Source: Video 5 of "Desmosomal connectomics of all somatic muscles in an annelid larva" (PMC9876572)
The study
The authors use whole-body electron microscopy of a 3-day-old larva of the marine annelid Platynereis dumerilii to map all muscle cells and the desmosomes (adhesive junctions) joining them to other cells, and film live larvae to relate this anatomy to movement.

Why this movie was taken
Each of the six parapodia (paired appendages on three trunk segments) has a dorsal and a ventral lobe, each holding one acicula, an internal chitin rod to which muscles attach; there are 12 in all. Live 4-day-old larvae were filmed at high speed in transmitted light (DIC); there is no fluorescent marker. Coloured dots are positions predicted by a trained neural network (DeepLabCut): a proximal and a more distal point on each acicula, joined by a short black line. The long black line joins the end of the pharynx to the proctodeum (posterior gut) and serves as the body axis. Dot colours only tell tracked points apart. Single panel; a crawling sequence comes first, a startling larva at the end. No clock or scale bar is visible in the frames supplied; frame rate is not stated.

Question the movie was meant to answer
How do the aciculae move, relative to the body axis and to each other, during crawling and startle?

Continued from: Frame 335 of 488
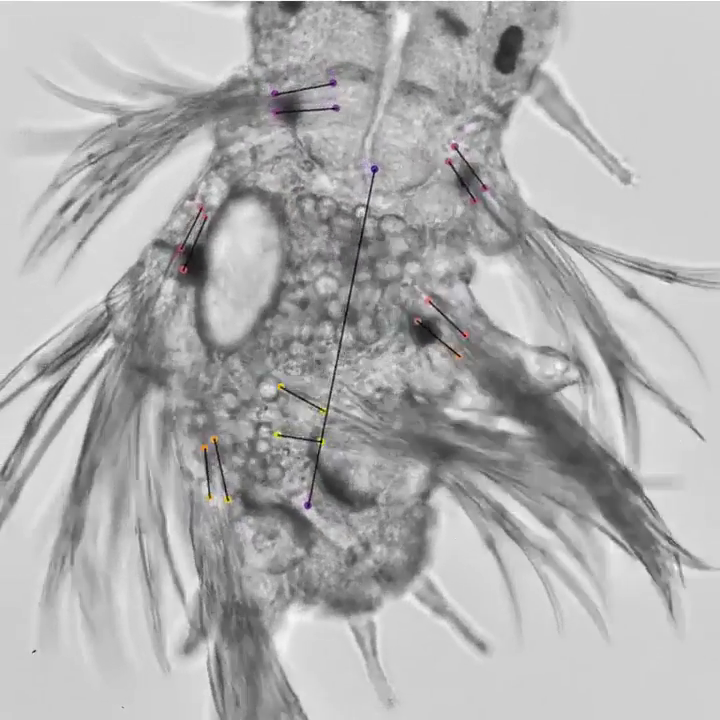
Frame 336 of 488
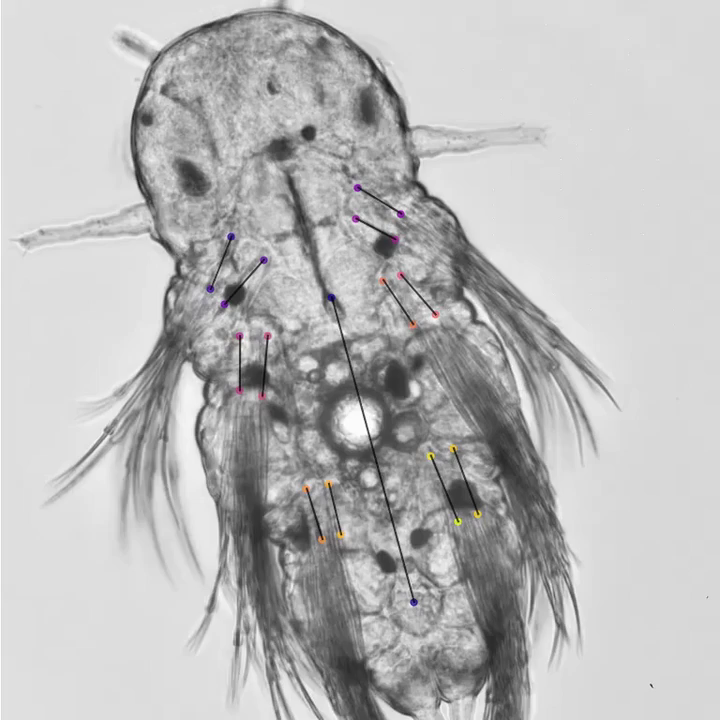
The movie cuts here to a separate recording, probably of another larva before its startle: the large oval oil droplet is replaced by a small round one near the midline, within a different gut. The jump from retracted to folded limbs is therefore not a movement, and the third parapodium's hold in the last frame has no visible ending.

This larva holds all six parapodia folded, with no sign of a limb wave. Its posture is nearly mirror-symmetric: the third pair's aciculae lie almost parallel to the gut axis, the second pair's tilt slightly outward, and the front pair's stand most oblique. Chaetal bundles sweep back along a straight, slender trunk, and no rod crosses the axis. Acicular and longitudinal muscles are probably balanced on the two sides, either relaxed or in low tone; one frame cannot say which. One front pair's rods are modestly splayed. This pose gives the baseline for judging whether a startle recruits the limbs together instead of in sequence.

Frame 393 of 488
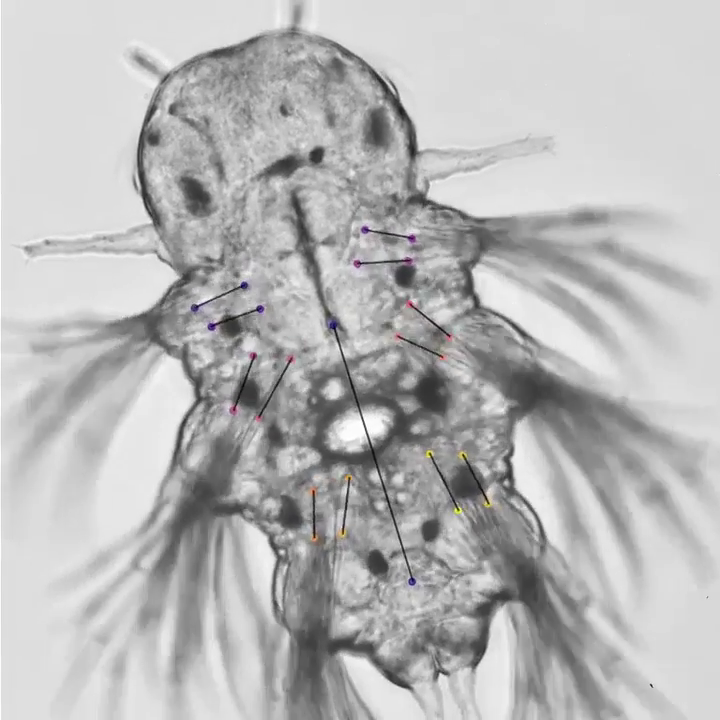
The larva startles: after staying essentially motionless for most of the interval, it starts raising all six parapodia together in the last ten frames. Just before, head, tail and chaetae shift rigidly from side to side for about five frames, by roughly 1% of the gut-axis length. This could be a vibration that triggered the response, but camera or stage shake cannot be excluded.

Chaetae on both sides and in all three segments begin to lift within a frame or two, and no limb first retracts its rods across the gut axis. This indicates broad, bilateral recruitment instead of the crawling wave. Earlier work on Platynereis larvae links such startles to water-vibration receptors and predator avoidance, with segments rising together or one frame apart [PMC6294549].

The aciculae swing outward by a front-to-rear gradient: the front pair's turn toward perpendicular, the second pair's moderately, the third pair's only slightly and a few frames later. The spread of the rear chaetae thus exceeds their rods' rotation.

The trunk shortens and widens at once. The gut axis contracts by roughly 15%, head and tail draw closer, and the round oil droplet flattens crosswise, so longitudinal muscles on both sides probably contract together with acicular muscles. One front pair's rods become nearly parallel, so their resting splay was posture-dependent.

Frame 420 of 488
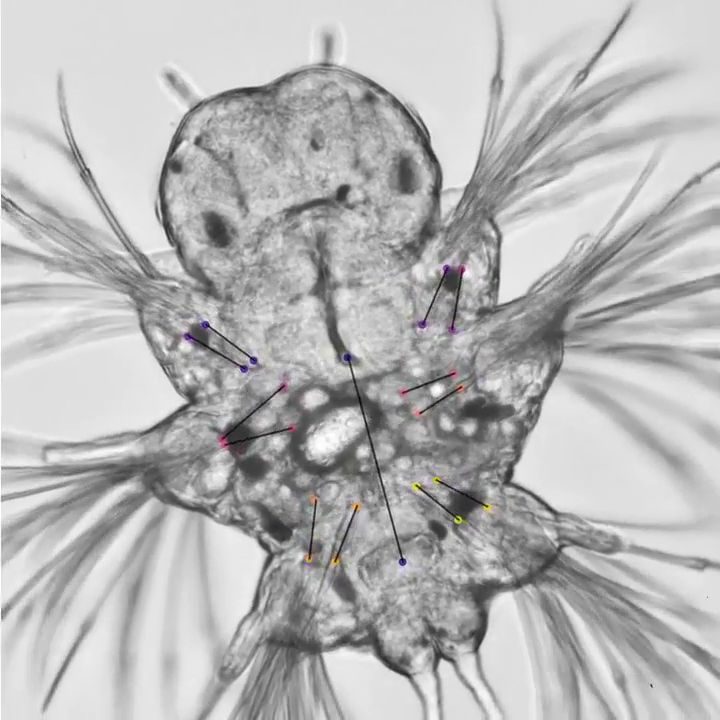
The startle keeps building through the whole interval as the larva draws into a spiny, contracted posture. The front limbs make most of their swing in the first half, whereas the trunk keeps shortening steadily and one rear limb turns mainly in the second half. Movement slows toward the end, so the muscles are approaching a sustained contraction instead of reversing as in a step.

The front-to-rear gradient deepens. The front pair's aciculae swing past perpendicular to point forward, about 25-45° from the gut axis. The second pair's reach slightly forward on one side and stop somewhat short of perpendicular on the other. In the third pair, one limb's rods turn clearly outward while the other's barely rotate, so recruitment is bilateral but not fully symmetric. The chaetae radiate around the body, probably deterring a predator.

The gut axis shortens by about another 20%, the head draws back onto the trunk and the midgut broadens, consistent with continued longitudinal contraction on both sides. The front and second rods on one side splay, then partly realign. The opposite second pair's markers meet at their outer ends, which may be a tracking error rather than independent lobe control.

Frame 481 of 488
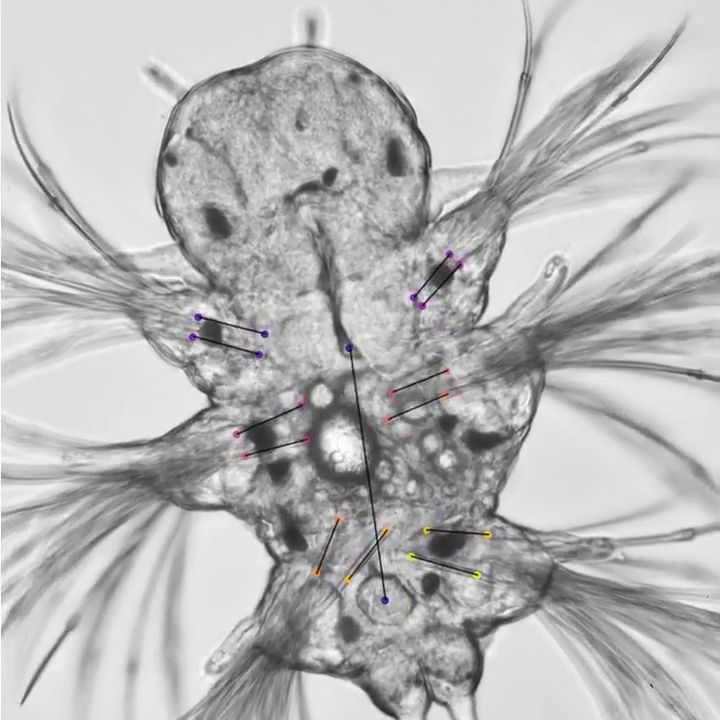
After a last 1-2% of shortening, the larva begins to recover from the startle in its trunk but not its limbs: the gut axis lengthens by about 20%, slowly at first, then faster before levelling off, while all six chaetal fans stay spread. Longitudinal muscles are probably relaxing while muscles that hold the limbs raised keep their tone, perhaps prolonging the spiny defence. A recovery slower than the rise is also known from earlier work on this startle [PMC6294549].

The front-to-rear gradient evens out. The front aciculae swing back toward perpendicular, by about 25-30° on one side, but still point forward. The third pair's rods turn further outward, strongly on one side and modestly in the limb that barely responded before. The inner rod tips travel farther than the outer ones, forward in front and backward in the rear, so trunk extension may rotate the rods passively, without new acicular pulls.

The flattened proctodeum rounds and the oil droplet turns lengthwise, as expected when compression eases. The second pair's meeting markers separate late and its rods become more nearly parallel, so that splay gives no firm evidence for independent lobe control. The weakly responding third limb's rods stay splayed by about 10-15°, perhaps through tilt out of focus.

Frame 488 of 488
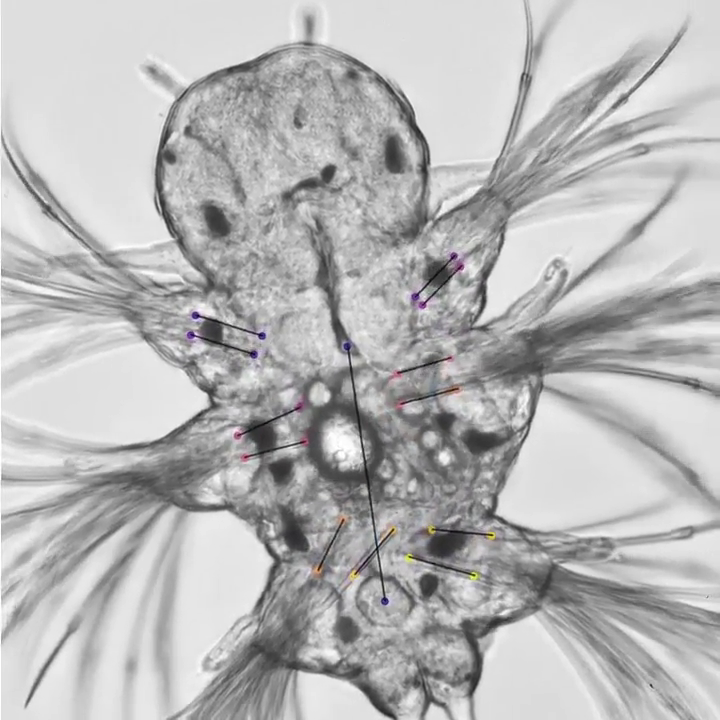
The larva still holds its spiny startle posture as the recording ends, with trunk recovery nearly stalled: the gut axis lengthens by only about 1% and all six chaetal fans remain spread. The opposing longitudinal muscles have probably reached a new balance, short of the resting length.

One second-segment parapodium shows the clearest change. Its chaetae swing slightly backward, continuing a drift that had already begun, which could be the first lowering of the limb. Both of its aciculae also appear to shift and rotate by roughly 5-8° back toward perpendicular. The lobe, its dark gland and the tissue around the rods stay almost still, however, and one rod's inner marker jumps across a missed detection. The apparent rod movement may therefore be largely tracking error, and it cannot show that local acicular muscles are changing tension.

Return to the folded pose is not seen. The startle therefore ends here as a sustained, bilateral hold, unlike the brief, alternating retractions and pushes of crawling.

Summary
Each parapodial lobe is built around an acicula, a chitin rod that muscles move through desmosomal attachments. From a folded pose (frame 1), the first larva starts one-sidedly (by 24) and steps by 45. In each established step, a limb bundles its chaetae and retracts its rods toward or across the midline, then rapidly protracts them and sweeps back with chaetae fanned. Steps pass from rear to front along each flank, except in the opposite flank's first strokes (86-125). The sides run about half a cycle apart, and each limb repeats every 65-90 frames or so (125-335). The trunk bends with the wave, probably through alternating longitudinal contraction, and the soft gut yields to the rods.

After a cut at 336, another recording begins with a folded, nearly symmetric larva. A slight whole-body jolt (380-384), possibly a vibration or camera shake, precedes the startle. From 385 all six parapodia rise together as the trunk shortens by a third, peaking around 420-425. The trunk partly re-extends by 481, but at 488 the gut axis is still about 19% below its resting length and the limbs stay raised.

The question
The movie answers this clearly for whole-limb motion but only partly for the two rods within a limb. In crawling, aciculae swing from backward-pointing to roughly perpendicular or forward while also moving inward and outward; neighbouring limbs hand over in sequence, the second about 15-25 frames after the third (125-335). In startle, all six limbs swing outward together without first retracting across the axis, most strongly in front (385-420), and then hold (420-488). The rods of one lobe pair usually turn together. Most splays are brief, but one of 30-50° lasts about 50 frames (24-80) and one of 10-15° persists through the startle (420-488). Tracking errors or rod tilt could explain them, so independent lobe control is unproven. Without a stated frame rate, and with apparently one larva per behaviour, speeds and variability remain unknown.

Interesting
1. Recovering rods cross the midline and deform the yolk-filled gut and oil droplet (130, 180, 218, 257, 286). The gut may act as a soft cushion, so yolk loss could change stride. The crossing is clear in projection; its depth and mechanical role are guesses. Test: volumetric imaging of larvae across yolk depletion.

2. A second parapodium repeatedly pushes before its diagonal partner, the opposite third, finishes recovery, by about 10-25 frames (151, 218, 286; sides exchanged at 257). This could reflect a crossed segmental circuit, but it also follows simply from sides half a cycle apart plus the rear-to-front lag on each flank. I am fairly sure of the pattern, not the mechanism. Test: see whether the offset changes with cycle length across many larvae, then ablate candidate commissural neurons.

3. After startle, the trunk lengthens by about 20% while the limbs stay raised (420-481). Longitudinal and acicular muscles may have separate tonic drives, although passive acicular tension could also hold the limbs. I am confident of the dissociation, in one event. Test: calcium imaging of both muscle groups during repeated startles.

